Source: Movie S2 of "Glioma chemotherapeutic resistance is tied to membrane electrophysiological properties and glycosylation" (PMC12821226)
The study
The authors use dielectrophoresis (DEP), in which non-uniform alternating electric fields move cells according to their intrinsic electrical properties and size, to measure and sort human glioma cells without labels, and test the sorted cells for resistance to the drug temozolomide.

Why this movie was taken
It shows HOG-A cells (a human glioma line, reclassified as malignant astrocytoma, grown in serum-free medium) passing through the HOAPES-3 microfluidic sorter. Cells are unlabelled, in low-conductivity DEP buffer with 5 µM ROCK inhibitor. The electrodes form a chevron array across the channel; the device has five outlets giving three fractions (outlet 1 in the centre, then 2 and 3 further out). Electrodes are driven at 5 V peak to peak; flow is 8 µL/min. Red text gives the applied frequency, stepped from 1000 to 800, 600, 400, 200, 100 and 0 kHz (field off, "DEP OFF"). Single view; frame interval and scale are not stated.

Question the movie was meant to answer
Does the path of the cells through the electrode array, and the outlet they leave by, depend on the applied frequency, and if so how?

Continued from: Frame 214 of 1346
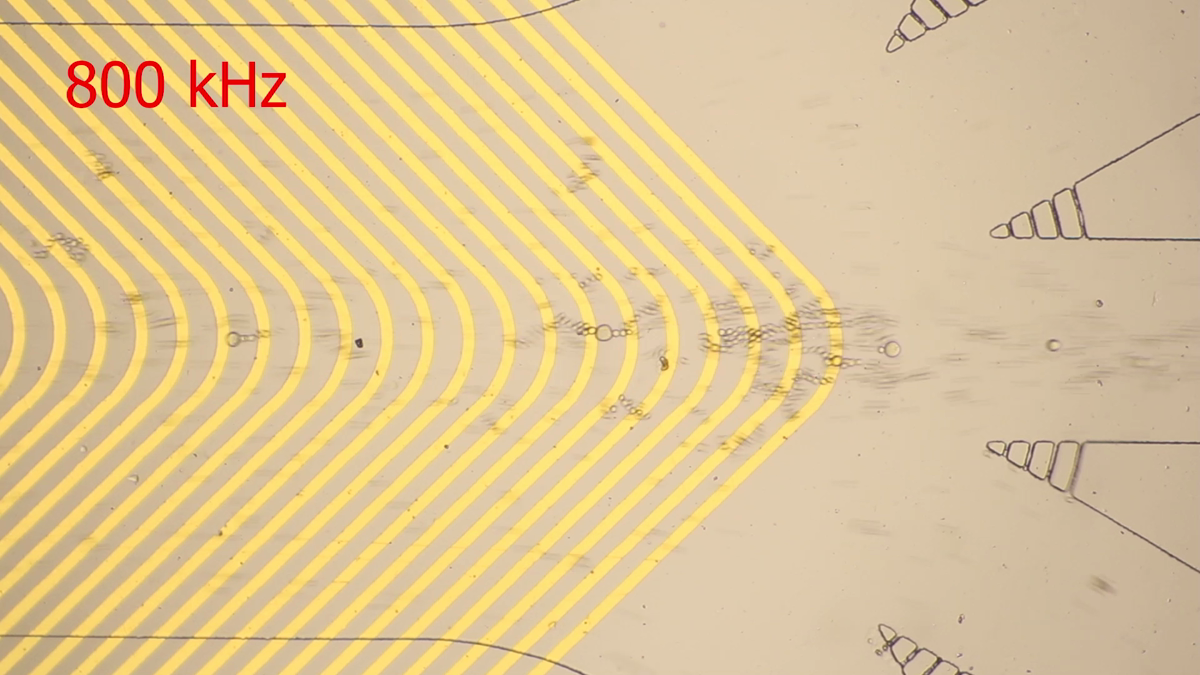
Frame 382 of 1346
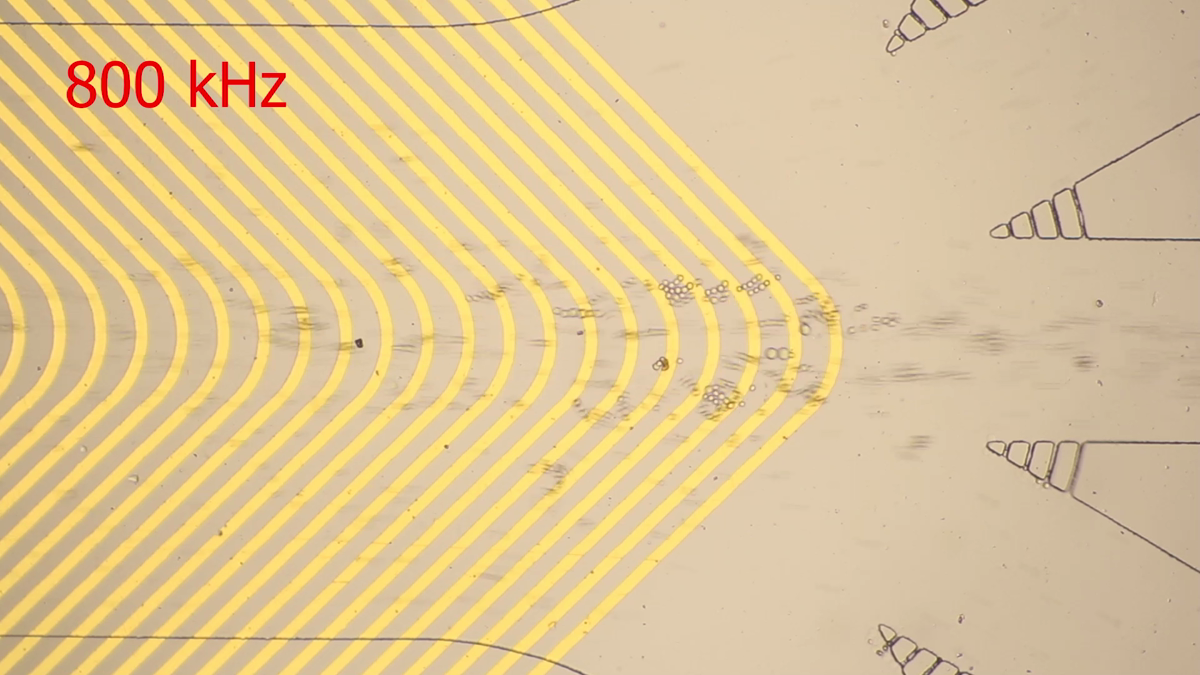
The glioma cells still show strong positive DEP at 800 kHz, and the outlets can now report it: the fast cells leaving have been guided at this frequency, and the stream into outlet 1 is about as narrow and dense as at 1000 kHz. Induced dipoles persist too, with chains crossing electrode gaps and rafts growing and emptying on both arms. On one arm this happens twice: a large raft gathers, slides off the last electrode and loosens as it passes just inside the outlet 1 and 2 divider into outlet 1, then a second raft builds in its place and leaves. Rafts therefore release whole groups at once, which makes the stream pulse without any change in the field.

Oversized bodies keep passing close to the midline, and at least one reaches outlet 1. Two now touch end to end along the flow, as similarly polarized bodies would. The fixed dark body repeatedly gains and loses neighbouring cells, so their contact is reversible.

Escape also continues: the slow off-axis group disperses into outlet 2, and blurred clumps still pass outside the focused stream. Because escape occurred at 1000 kHz too, it gives no clear sign of weaker attraction. The loss of guidance probably lies at lower frequency.

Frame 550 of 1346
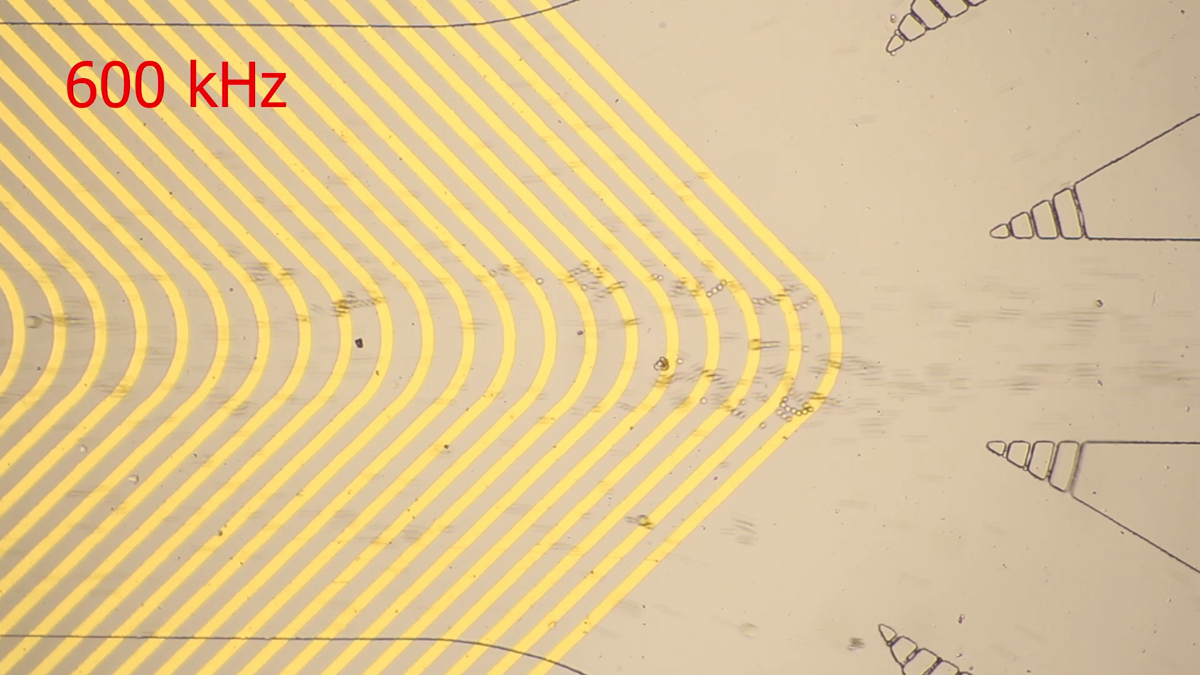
The glioma cells remain under positive DEP after the step to 600 kHz, so current still appears to cross their membranes well enough to polarize the interior. Chains bridging electrode gaps persist, along the flow near the midline and tilted on the arms, and the fast cells leaving, now guided at 600 kHz, still form one narrow stream into outlet 1. A raft near the tip on one arm is already growing at 800 kHz, is larger just after the step, then gives way to short chains; a small group later gathers on the opposite arm, so raft turnover continues.

Only the upstream part of the array hints at weaker attraction. There the core of the midline stream is roughly a fifth fainter than at 800 kHz, while cells a little farther out are as frequent as before. Cells may be taking more electrodes to reach the midline, yet still arriving by the last one. A dip in supply would be expected to thin the flanks too, but could contribute.

Off-axis clumps probably cross much of the array on either arm with almost no inward shift, as before. One dark clump nears the divider between outlets 2 and 3, farther out than earlier escapes I noted; one case cannot establish a frequency effect.

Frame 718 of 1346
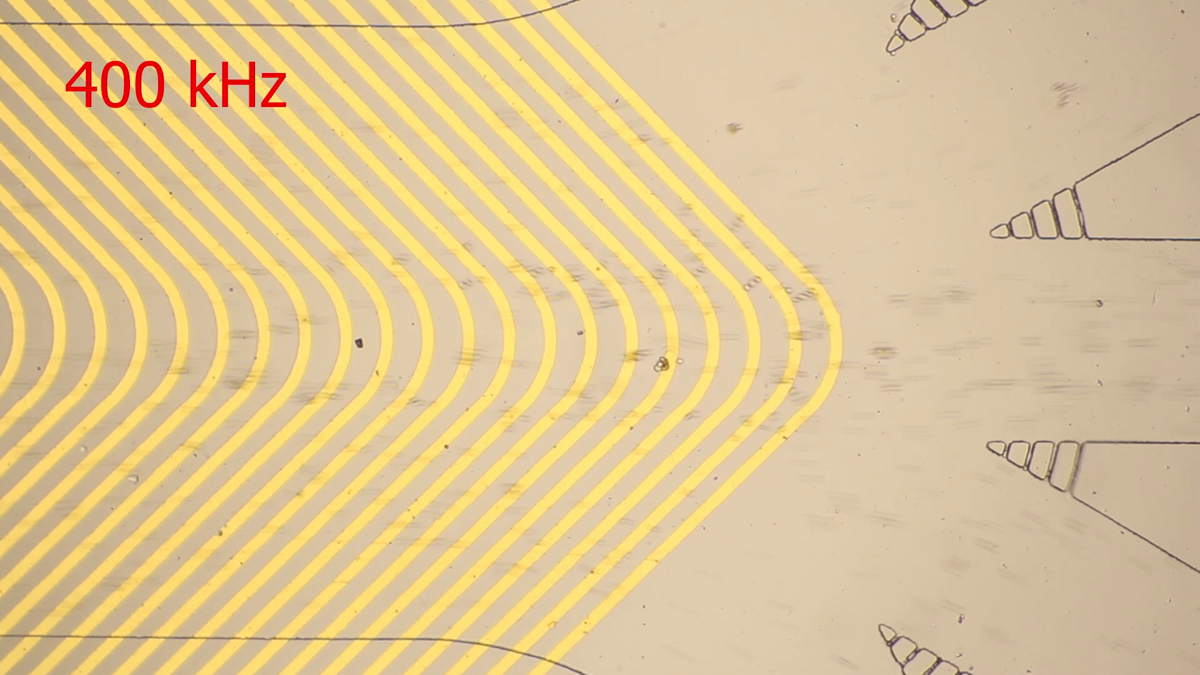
The glioma cells stay under positive DEP at 400 kHz, but guidance now weakens. As frequency falls, the membrane screens more of the interior, so each cell polarizes less and drag wins sooner. Before the step, a raft containing several larger bodies rebuilds at the tip at 600 kHz, so capture was still strong there.

Within about twenty frames of the step, the single midline stream loses its core. Past the array its centre carries roughly a third less signal, and over the last electrodes cells now run in two lanes flanking the midline. The change lasts through the rest of the interval and affects both arms, which sets it apart from raft turnover. Most streaks still enter outlet 1, while more pass the outlet 1 and 2 dividers. The lanes probably reflect the array's shape: the straight arms still lead cells inward, but the gaps widen at the rounded tips, where the field is weaker by design in an earlier version (PMC6853802), so weakly held cells let go before reaching the midline.

Cells still form tilted chains across electrode gaps, and a raft grows along one arm before emptying. Some chain while others pass unfocused. This would fit a range of crossover frequencies, with small or low-capacitance cells losing attraction first, but height in the flow could also separate them.

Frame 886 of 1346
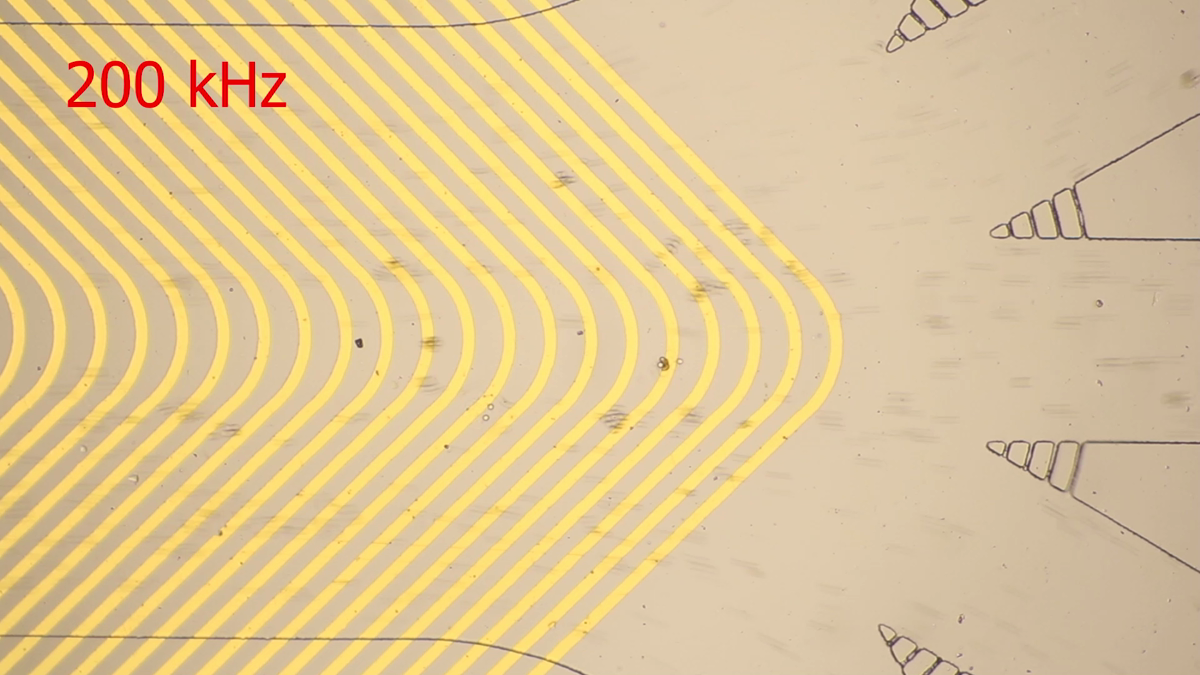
At 200 kHz the glioma cells lose enough positive DEP that many are released before they reach the midline. Slow field cycles give the membrane more time to charge and screen the conductive cytoplasm, so the cell polarizes less and drag takes over sooner. Before the step, rafts rebuild on both arms while the field is still at 400 kHz, joined by tilted chains, and one raft loosens as it leaves; attraction at 400 kHz is weakened but still substantial.

Soon after the step, one raft survives near the tip. Later, few sharp chains remain, the remaining groups are small and motion-blurred, and the midline stream thins further. The two flanking lanes now outweigh the centre, lie farther apart past the last electrode, and fray into faint streaks toward both outlet 2 branches, so only about half the streak signal still lines up with outlet 1. If the cells enter along the side walls, lanes this close to the axis mean that guidance is failing late in the array, not absent. Many cells now leaving have probably crossed most of the visible array at 200 kHz, so this is a frequency effect rather than delay.

The dark body keeps its nearest neighbours throughout, so those are probably stuck, unlike the reversible contacts noted before.

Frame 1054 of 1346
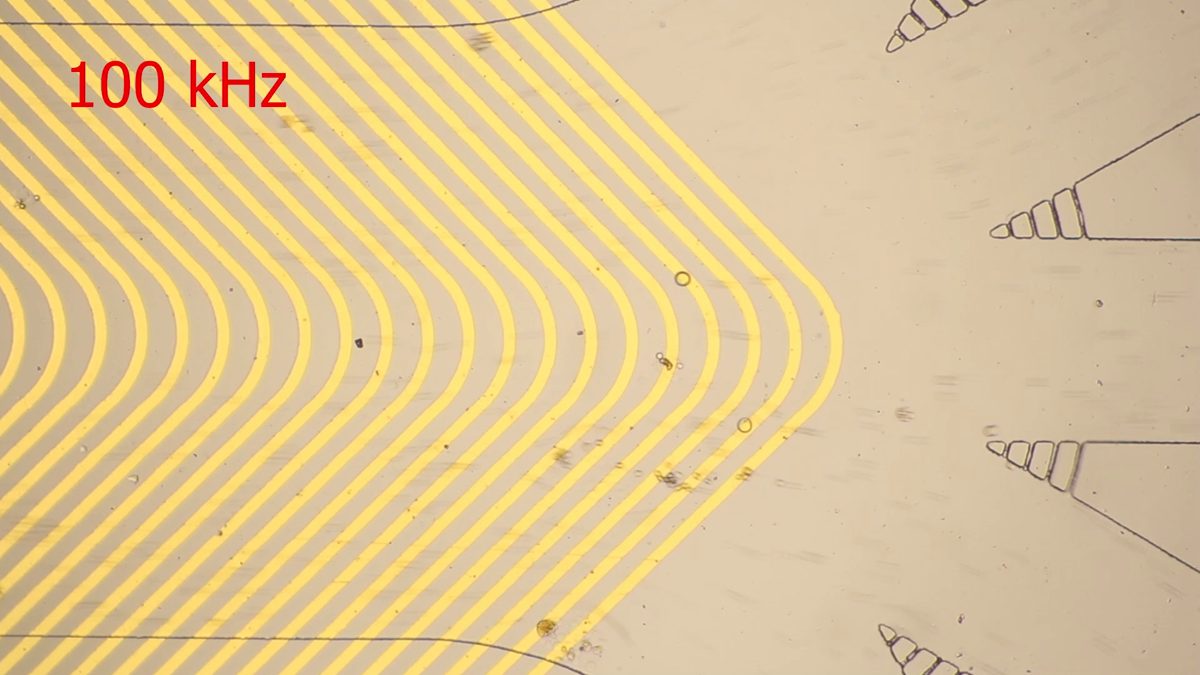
The glioma cells are now only partly guided at 200 kHz: they are turned inward but rarely reach the midline. No large raft rebuilds near the tip, and a gap opens along the axis through the visible array, with a broad lane on each side. This outlasts ordinary raft turnover. The lanes are densest where the straight arms begin to curve into the tips, which fits weakly held cells letting go as the field weakens and drag presses more squarely across the electrodes. They end close to the outlet 1 and 2 dividers, so cells divide between these outlets, and less than half the streak signal lines up with outlet 1. Other streaks lie all the way out to the walls, as if those cells had hardly been turned at all. The spread would fit cells differing in membrane capacitance and size.

An oversized body crosses more than ten electrodes almost parallel to the flow, with barely any inward shift, so a large volume alone does not secure guidance. Clumps also pass farther out, one following the side wall to the array's edge, and another reaches the divider tip between outlets 1 and 2.

Short rows and compact groups persist on one arm, through remaining attraction or adhesion. The dark body keeps one neighbour but loses and gains others, so I overstated how firmly they all stick.

The drive has only just dropped to 100 kHz, so these paths mostly report 200 kHz.

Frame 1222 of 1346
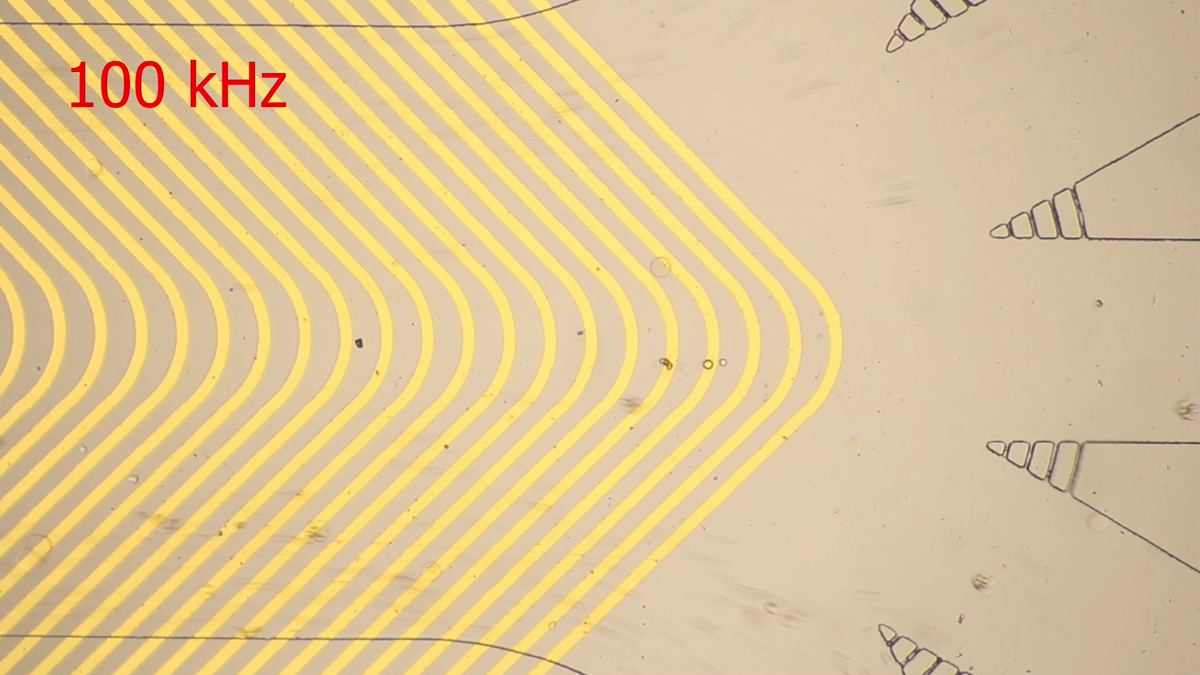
The glioma cells are barely guided at 100 kHz, as expected when the membrane charges almost fully each cycle and screens the cytoplasm. The short rows left from 200 kHz depart and no rafts or tilted chains replace them. Within about forty frames of the step the inner lanes drain from the array, and single cells then travel in broad bands along both side walls, reaching only part of the way inward, and fan toward the outer outlets. The axis, where attraction had concentrated cells, is crossed only by occasional clumps, oversized bodies and a few streaks.

The objects still near the axis may say little about polarization. An upstream wall-focusing channel would align single cells better than clumps or unusually large bodies, so these may simply have entered off the wall streams. One clump crosses the array far from the midline with almost no inward shift and heads into outlet 2; another, already near the axis, is carried into outlet 1. The central position of oversized bodies earlier was therefore weaker evidence for size-enhanced attraction than I suggested. One appears to slow and defocus, perhaps rising toward the ceiling by buoyancy or weak negative DEP, though neither is shown.

A nearly stationary pair just beyond the dark body probably adheres to the floor. A compact rosette nearby looks more like adhesion than dipole chaining. Only field-off can show whether any guidance remains.

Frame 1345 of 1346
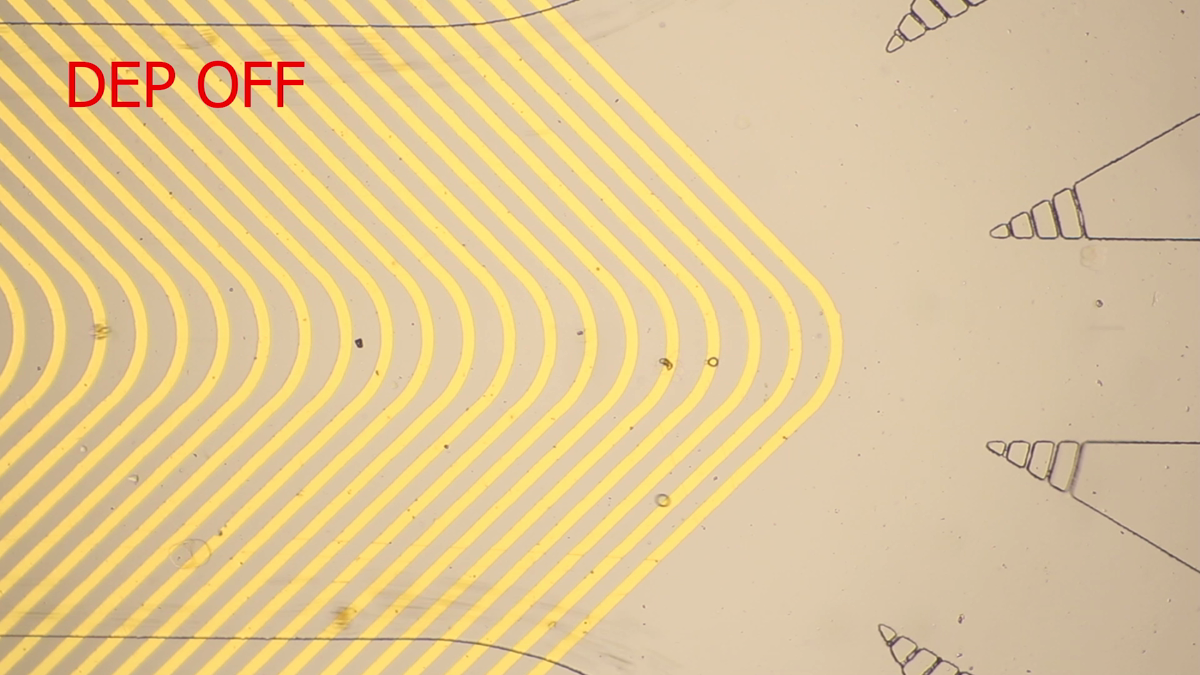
With the field off, the glioma cells simply follow the flow, and nearly all single cells arrive along the side walls. The axis was already almost empty; what changes now is that the broad bands shrink, soon after switch-off, to thin wall-hugging streams leading toward the outer outlets. An earlier version of the device set up the same two wall streams with a ridged channel upstream, and unpowered cells stayed in them (PMC6853802). The crowded midline at high frequency therefore required strong inward guidance by positive DEP. The prompt narrowing also means that 100 kHz had still pushed some cells part of the way inward; that was weak DEP, although its sign is not shown, since cells repelled by slanted electrodes could be steered inward too.

One sharply resolved cell crosses an arm almost parallel to the flow, without sliding inward. Clumps still arrive, one on the midline, so adhesion can hold cells together without induced dipoles. An oversized body advances, then stalls off-axis, probably by surface contact, while another, out of focus, creeps past the last electrode in line with outlet 1. The dark body and one of its paired neighbours also stay fixed, supporting adhesion; the other neighbour is gone.

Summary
Suspended HOG-A cells are sorted by a contest between drag and positive DEP, set by how well current crosses their membranes. In an earlier version of the device a ridged channel first sends cells along the side walls (PMC6853802), and the field-off cells here run there too, so reaching the centre requires the electrodes. At high frequency the membrane couples capacitively, the conductive cytoplasm polarizes, and electrode attraction plus drag steers cells inward. At lower frequency the membrane screens the interior and drag dominates. At 1000 kHz (to frame 208) cells concentrated on the midline, formed chains and creeping rafts that repeatedly emptied and refilled, and mostly left by outlet 1; some clumps escaped off-axis. Focusing was almost unchanged at 800 kHz (from 211) and 600 kHz (from 445), apart from a slightly fainter core upstream at 600. At 400 kHz (from 622) the stream lost its core and split into two lanes flanking the midline, though rafts could still rebuild. At 200 kHz (from 835) the axis progressively emptied between broad lanes ending near the outlet 1 and 2 dividers. At 100 kHz (from 1051) cells spread in broad bands along the walls, and with the field off (from 1231) these narrowed to wall-hugging streams. The frame interval is unknown, so elapsed times cannot be given.

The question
Yes: path and exit direction depend on frequency, and the change is graded. The share of streak signal lined up with outlet 1 just past the array is about 0.7 at 1000, 800 and 600 kHz, 0.6 at 400, 0.4 at 200 and 0.25 at 100 kHz. These are signal shares, not cell counts: slow, sharp cells weigh more, and cells hugging the walls partly leave the view. Over the last electrodes the share falls from about 0.75 at 1000 kHz to almost nothing with the field off, when single cells run along the walls toward the outer outlets. A companion recording of D54 glioma cells in a HOAPES device shows the same contrast between field on and off. Cells do not switch abruptly from centre to wall; they end at intermediate distances, releasing progressively earlier along the chevron, so they probably differ in polarizability, though height and clumping also spread them. The switch-off narrowing shows that weak steering persisted at 100 kHz. Outlet 3 entry is scarcely visible, and frequency only descended, so drift in supply or cell condition is not fully excluded.

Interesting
At 400–200 kHz cells left in two lanes rather than one blurred stream. The rounded tips, where gaps widen and the field weakens, probably release weakly held cells first, so intermediate frequencies could load outlet 2 with cells of intermediate membrane properties. I am confident in the lanes, moderately in the cause. Test by counting cells per outlet against frequency and measuring the membrane capacitance of each fraction.

Oversized round bodies travelled near the midline at high frequency, chaining end to end with smaller cells along the flow (frame 196), as particles of like polarization do along a field (PMC6190311). They could be giant, possibly polyploid cells, a type reported in glioblastoma lines and linked to therapy resistance (PMC9865596). I am moderately confident they are cells, weakly that they are polyploid; some also passed near the axis when guidance was weak. Test with DNA and viability dyes, then temozolomide survival by size.

Cells chained across electrode gaps and left as whole rafts (frames 13–73, 214–382), and clumps persisted with the field off, so sorting may be partly collective and blur single-cell differences. I am confident about induced-dipole chaining, fairly about adhesion in some clumps, and unsure either changes outlet composition. Test by diluting or dissociating the cells at fixed frequency, with viability staining to detect dead-cell aggregates.

